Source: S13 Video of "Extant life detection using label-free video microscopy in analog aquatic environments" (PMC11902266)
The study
The authors use a field-portable off-axis digital holographic microscope (405 nm laser, no stain or label) to film water and melted ice from extreme sites, and ask whether motion, shape and optical properties can serve as signs of life.

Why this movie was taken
It is the example recording from Kings Pool, a warm freshwater spring in Ash Meadows, Nevada. The caption calls it in situ, while the text describes recordings at about 20°C in the lab; no added stimulus is mentioned for it. Single greyscale panel; the caption does not say whether it is an amplitude or phase image, or how it was processed. No colour reports a marker; red arrows were added by the authors to point at objects of interest. Scale bar 50 µm. The number at top left (0 to 50) appears to be a frame count. Every other original frame is kept, giving 7.5 frames per second, so about 0.13 s per frame if played in real time.

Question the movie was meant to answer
Do any particles in this water move in a way that differs from passive motion (Brownian motion, flow, sinking or floating), and if so, how?

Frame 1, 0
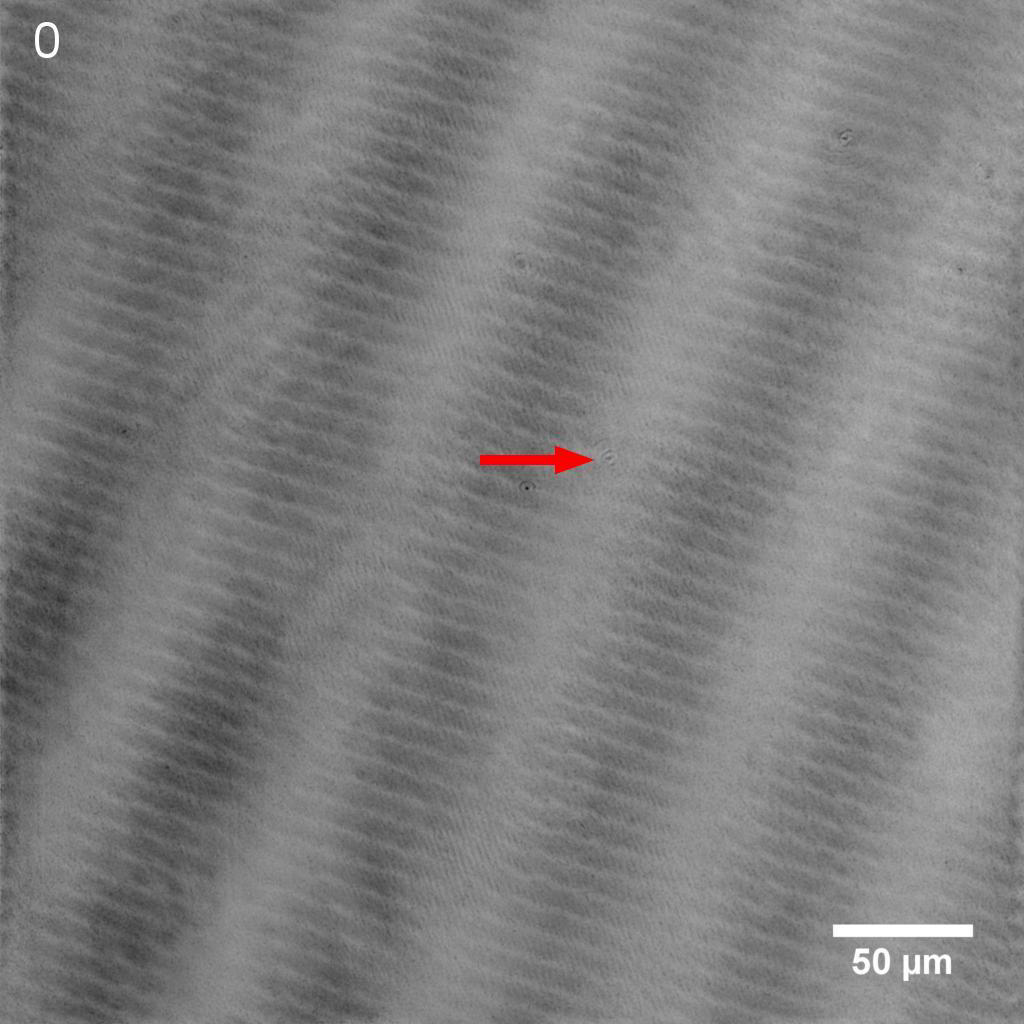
The system is a thinly populated sample of warm-spring water, in which any microbes are suspended among mineral grains and detritus. Only a handful of micrometre-scale particles stand out across roughly 370 µm of water, some as compact dark points and others as faint rings, which probably lie outside the focal plane. The banding is laser interference, not biological structure.

In general, a free-swimming bacterium turns ion flow across its membrane into flagellar rotation, while a flagellated protist uses ATP-driven dynein to bend its flagella. At this scale viscosity overwhelms inertia, so a cell stops almost as soon as its motor does, and sustained travel requires continuous energy use. A passive 1 µm particle at about 20°C would diffuse only a few micrometres in the roughly 7 s this clip probably lasts, whereas a swimmer at tens of µm/s could cover 100 µm or more. Flow or sinking would instead carry neighbouring particles along together, making them the internal control.

The arrowed particle near the centre is a faint, ringed object with no resolvable flagellum or internal structure, and a darker particle lies about 30 µm away. Neither can yet be called alive, because one frame contains no motion; the test is whether the arrowed one departs from its neighbours.

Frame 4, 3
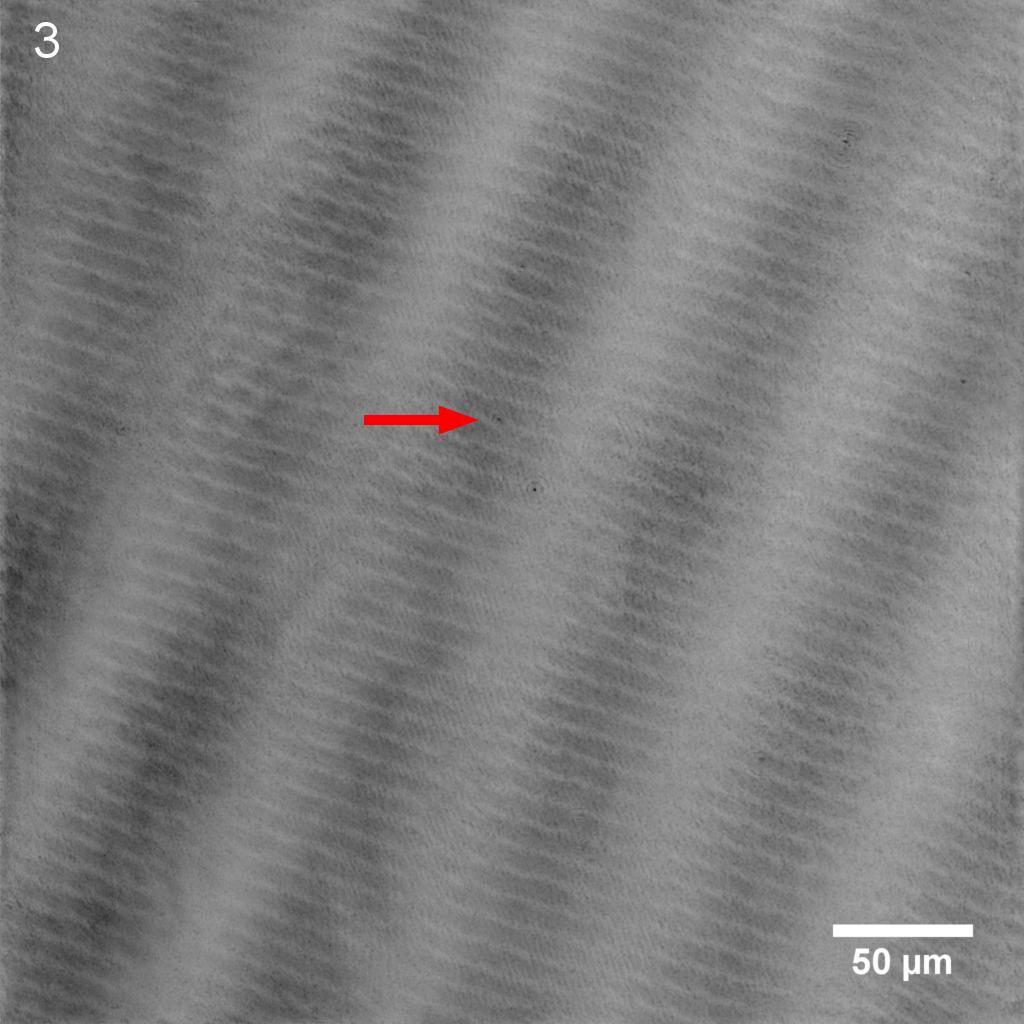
The arrowed particle is swimming: it covers about 42 µm in roughly 0.4 s (if played in real time), whereas a 1 µm particle would typically diffuse less than 1 µm. Its dark neighbour and the other trackable particles shift only about 1 to 3 µm, mostly the opposite way, so a shared current or stage drift cannot explain it. Self-propulsion is therefore by far the likeliest cause, marking this particle as probably a living cell.

The cell advances about 21, then 17, then only 5 µm per frame, so its projected speed falls from about 160 to 40 µm/s. With no inertia to coast on, it has either cut its thrust, perhaps to reorient, or turned along the optical axis. Its image changes from rings to a compact dark spot, which fits some change in depth. The early speed exceeds that of typical flagellated bacteria (20–60 µm/s elsewhere), hinting at a small flagellate or an unusually fast bacterium, but no flagellum is resolved.

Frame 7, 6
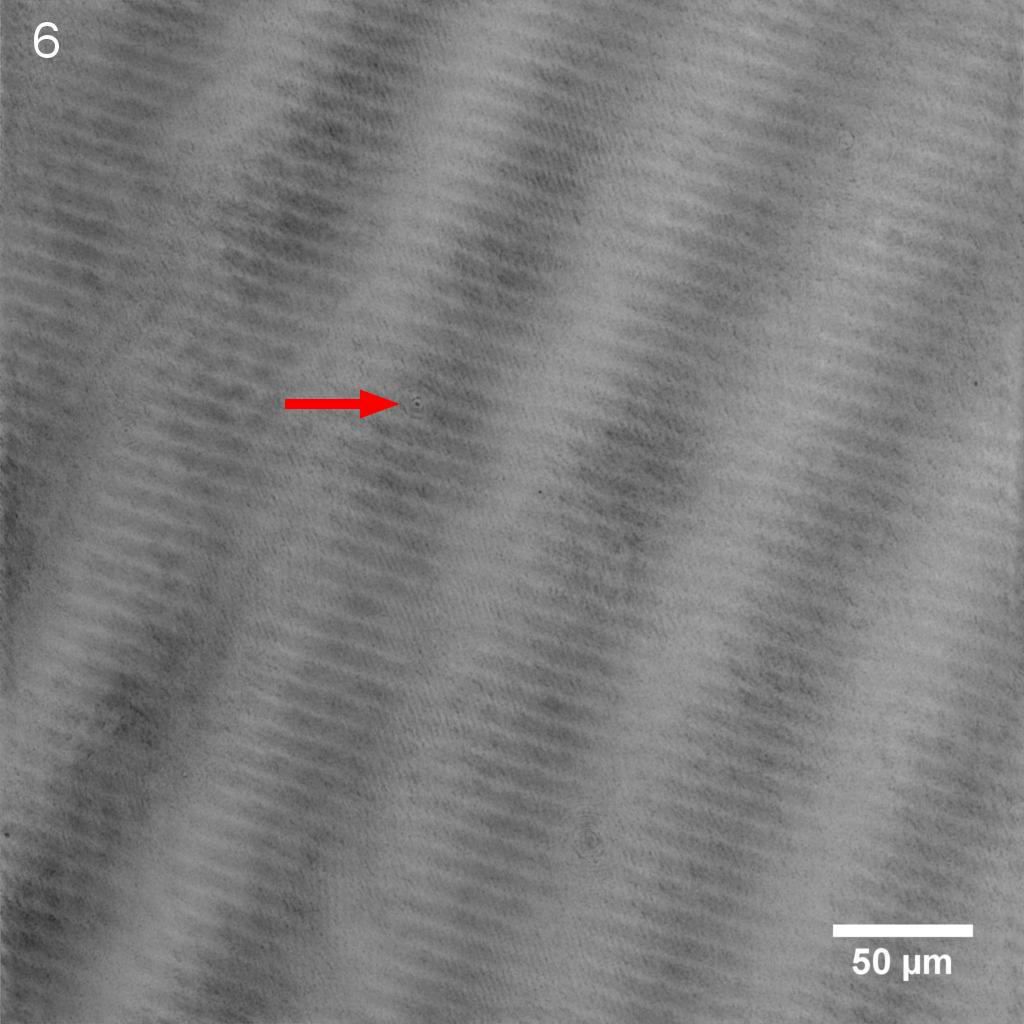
The cell keeps swimming, and the slowdown was brief: it covers about 11, 12 and then 6 µm per frame, or roughly 85, 90 and 45 µm/s if played in real time (approximate, because its image is very faint midway). It has now travelled about 70 µm in 0.8 s without reversing, while the dark neighbour and another trackable particle drift only about 2 to 5 µm the opposite way. Sustained travel against that drift strengthens the case for an energised motor.

At this scale, regaining speed requires renewed thrust or a return toward the imaging plane. Alternating fast and slow steps could reflect brief motor pauses, or a curved or helical path projected onto a plane; 0.13 s sampling cannot separate these. The cell fades and then returns as a ringed dark point, but the neighbour also changes contrast, so the earlier inference of a depth change is weaker than I suggested. Bacterium or flagellate remains unresolved.

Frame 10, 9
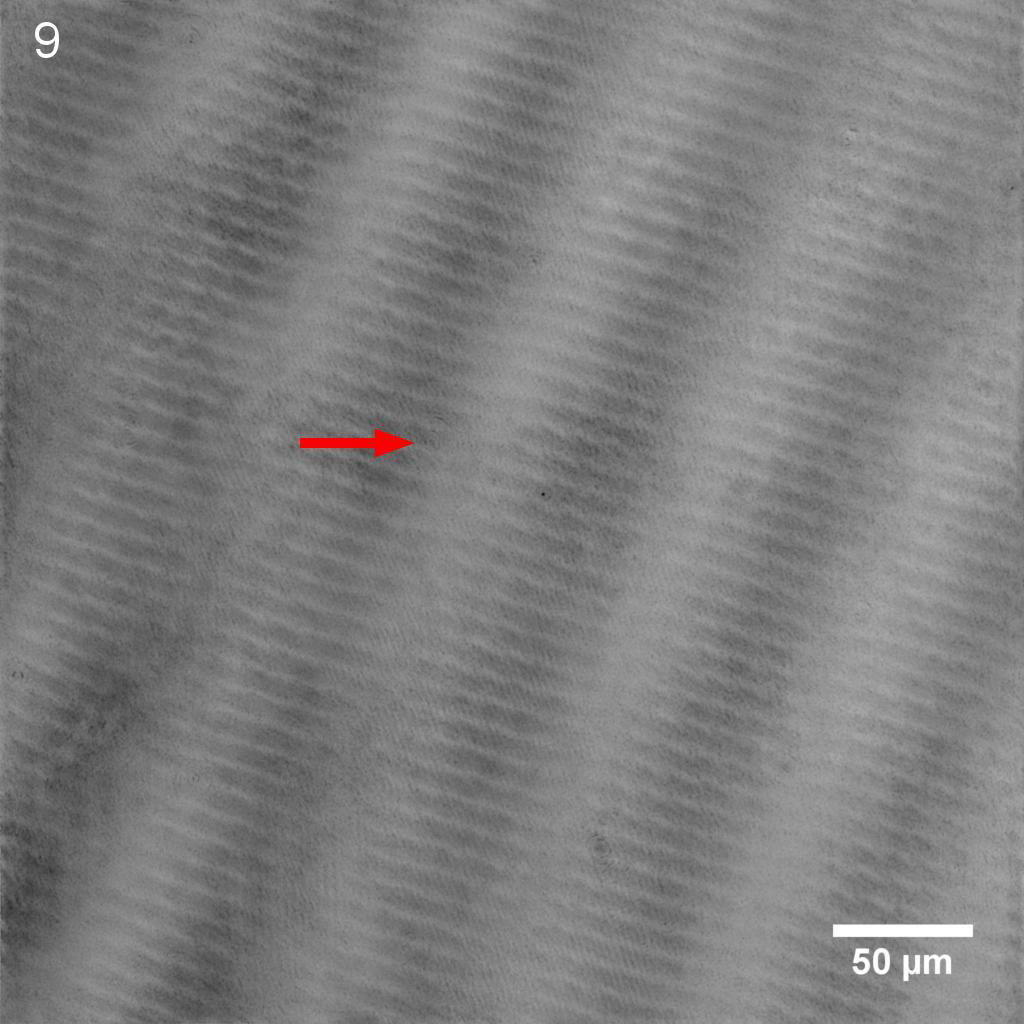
The cell nearly stops and then changes course, which looks like a reorientation. It moves less than 1 µm in the first step, then about 7 µm in each of the next two (roughly 50 µm/s if played in real time). The last position rests mainly on the authors' arrow, because the cell has almost vanished. Having moved away from its dark neighbour, the cell now partly closes that gap.

In other bacteria, flagellar motors switch direction, or pause, to turn the cell within about 0.1 to 0.2 s; flagellates turn by altering their beat. Either could explain this stop and turn, but so could a curved path through depth. The neighbour sharpens while the cell fades, so an overall loss of contrast is unlikely and a move out of focus is plausible.

The neighbour shifts only about 1 µm, but another ringed particle moves about 5 µm, so this interval alone is weaker evidence for swimming than the earlier fast run.

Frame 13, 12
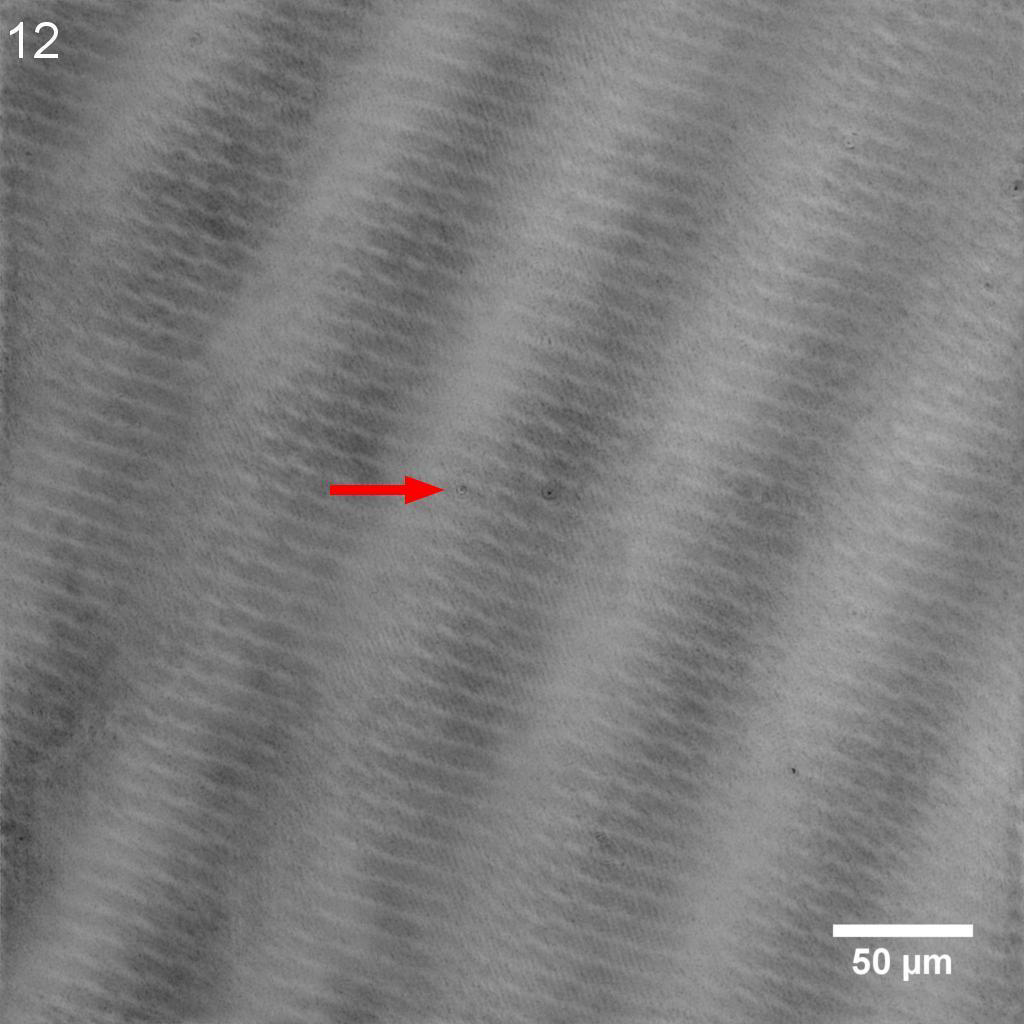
The cell has held its new course, so the stop at clock 9 was a true turn followed by a new run, not a loss of drive. It covers about 8, 10 and then only 3 µm, or roughly 60, 75 and 20 µm/s if played in real time; its faint starting position makes the first step uncertain. The dark neighbour and a newly sharp particle both drift about 2 to 3 µm in a shared direction, while the cell travels some 20 µm obliquely to it, so the drift can supply only a small part of this movement. Diffusion would move a 1 µm particle under 1 µm in the last two steps, so propulsion is again the best explanation, repairing the weak evidence at clock 9.

A fast run, near-stop and slower run at an angle resemble a run-and-turn pattern, though a helical path is still possible. The cell is a compact dark spot, then ringed, then compact again, but the neighbour gains rings too, so some focus change may be shared. The gap to the neighbour narrows to about 31 µm, with no sign of attraction.

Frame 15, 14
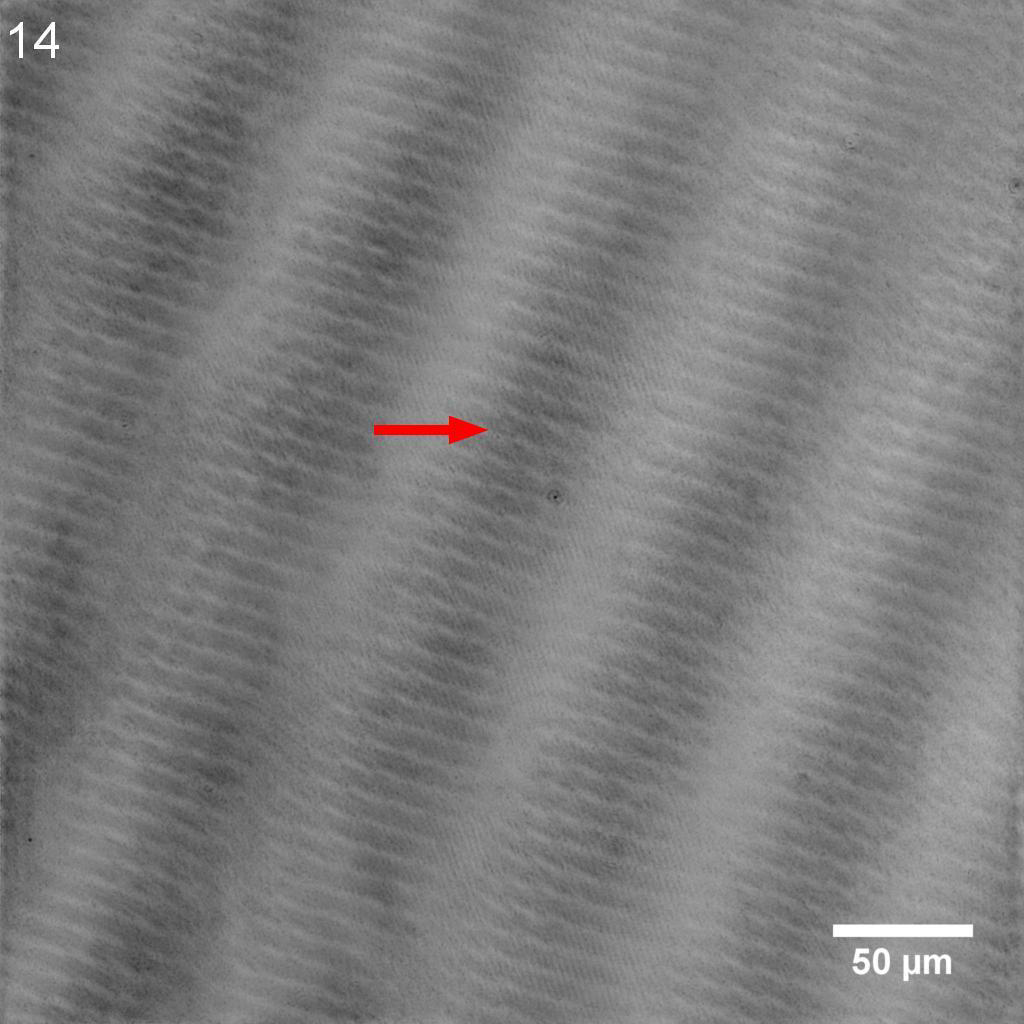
The cell makes two turns in succession, so the slowing at clock 12 preceded a change of course. It first swings by about 65° and covers about 14 µm toward its dark neighbour (roughly 105 µm/s if played in real time), closing the gap to about 17 µm. It then turns by roughly a right angle and moves about 18 µm (roughly 130 µm/s), with the gap widening again. This last step is provisional, because the cell itself is barely detectable at clock 14 and the arrow carries most of the evidence.

The neighbour and another dark particle drift only about 2 to 4 µm, and the cell's second step runs partly against that drift, so flow cannot explain it. Reaching high speed on a new heading within 0.13 s would require a rapid change in thrust direction, by flagellar switching or an altered beat; in a polarly flagellated bacterium, for example, turns of about 90° occur when the motor switches from backward to forward swimming (PMC8478464). A helical path remains possible. Approach without contact gives no evidence of attraction or avoidance. The cell's brief striped image could reflect an elongated body, motion or diffraction, so its identity stays unresolved.

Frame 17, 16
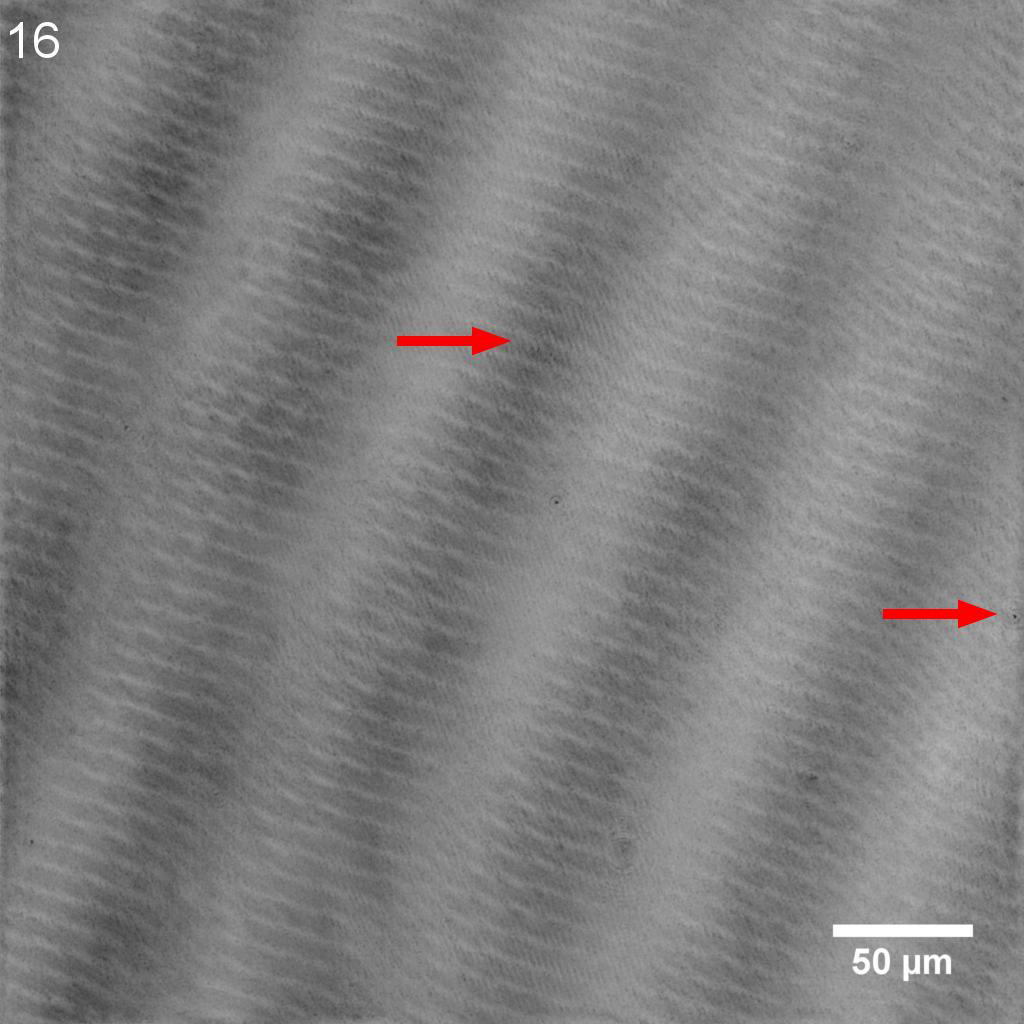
The cell has completed its turn and is running on the new heading, away from its dark neighbour. It reappears midway as a dark ringed spot on that course, which supports the sharp turn I called provisional at clock 14. Following the arrows, it advances about 19 then 14 µm (roughly 145 and 100 µm/s if played in real time), bending slightly; the endpoint is uncertain because the cell fades again at clock 16. The neighbour and another particle drift only about 2 µm, nearly opposite to this run, so the cell is most likely driving itself against the drift. Regaining its early speed after the turn suggests its motor still has ample energy, whichever type it is.

A second candidate is now marked near the field edge, a compact dark particle. Its arrow moves about 9 µm, also against the drift, suggesting another swimmer. One step is thin evidence, and two similar headings do not establish taxis.

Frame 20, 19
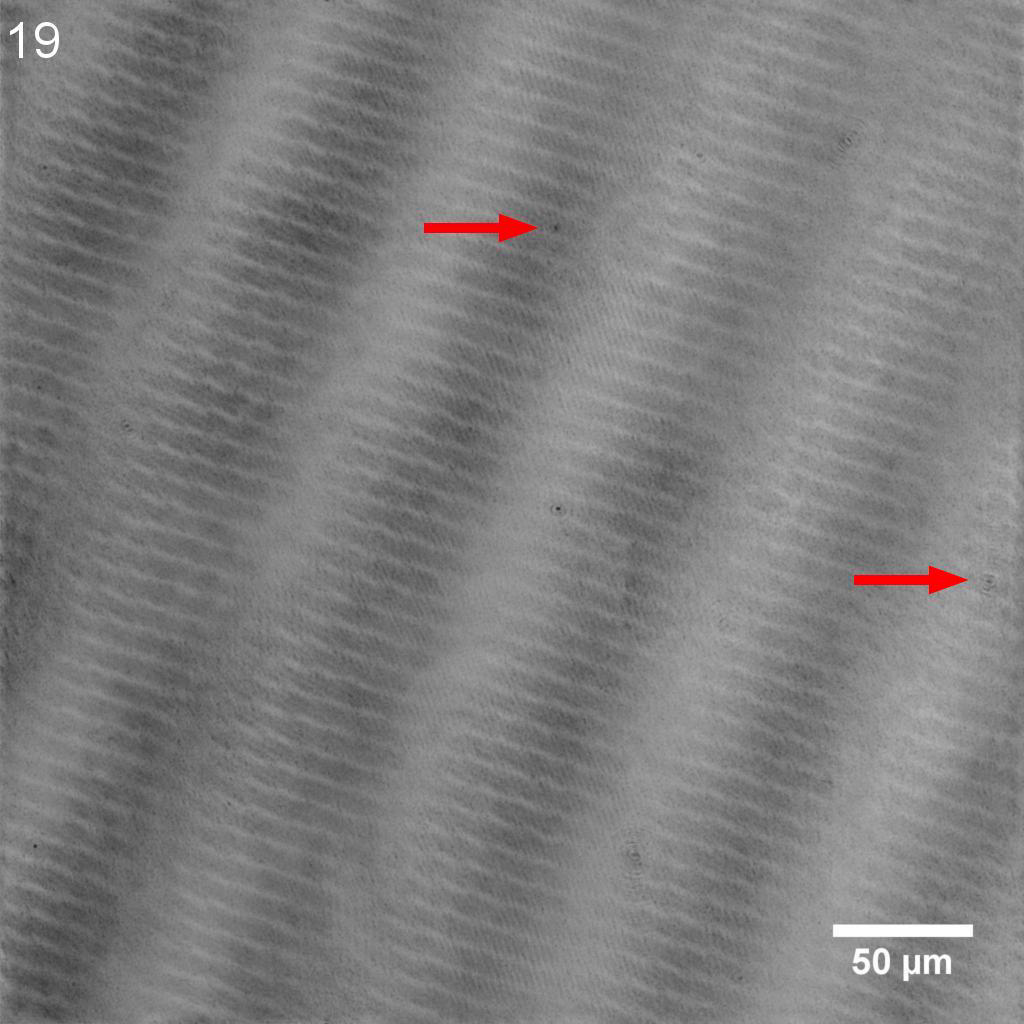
The first cell has settled into a sustained, nearly straight run: it covers about 15, 14 and 14 µm per frame (roughly 105 µm/s if played in real time) while still bending slightly. Such even progress implies nearly constant thrust, and suggests that its earlier slowing reflected real turns or a path tilted through depth rather than an inherently unsteady motor. Its neighbour and another dark particle drift only 2 to 3 µm, roughly the opposite way. The cell looks striped, faint, then compact while its speed barely changes, so the stripes are probably diffraction rather than body shape.

The second candidate is now also probably a living swimmer. It advances about 5, 8 and 11 µm, turning by roughly a right angle before the last step, which neither the drift nor diffusion explains. The two headings diverge, so a shared current or common taxis is unlikely. Independent steering fits better, by flagellar switching or a changed beat; neither is resolved.

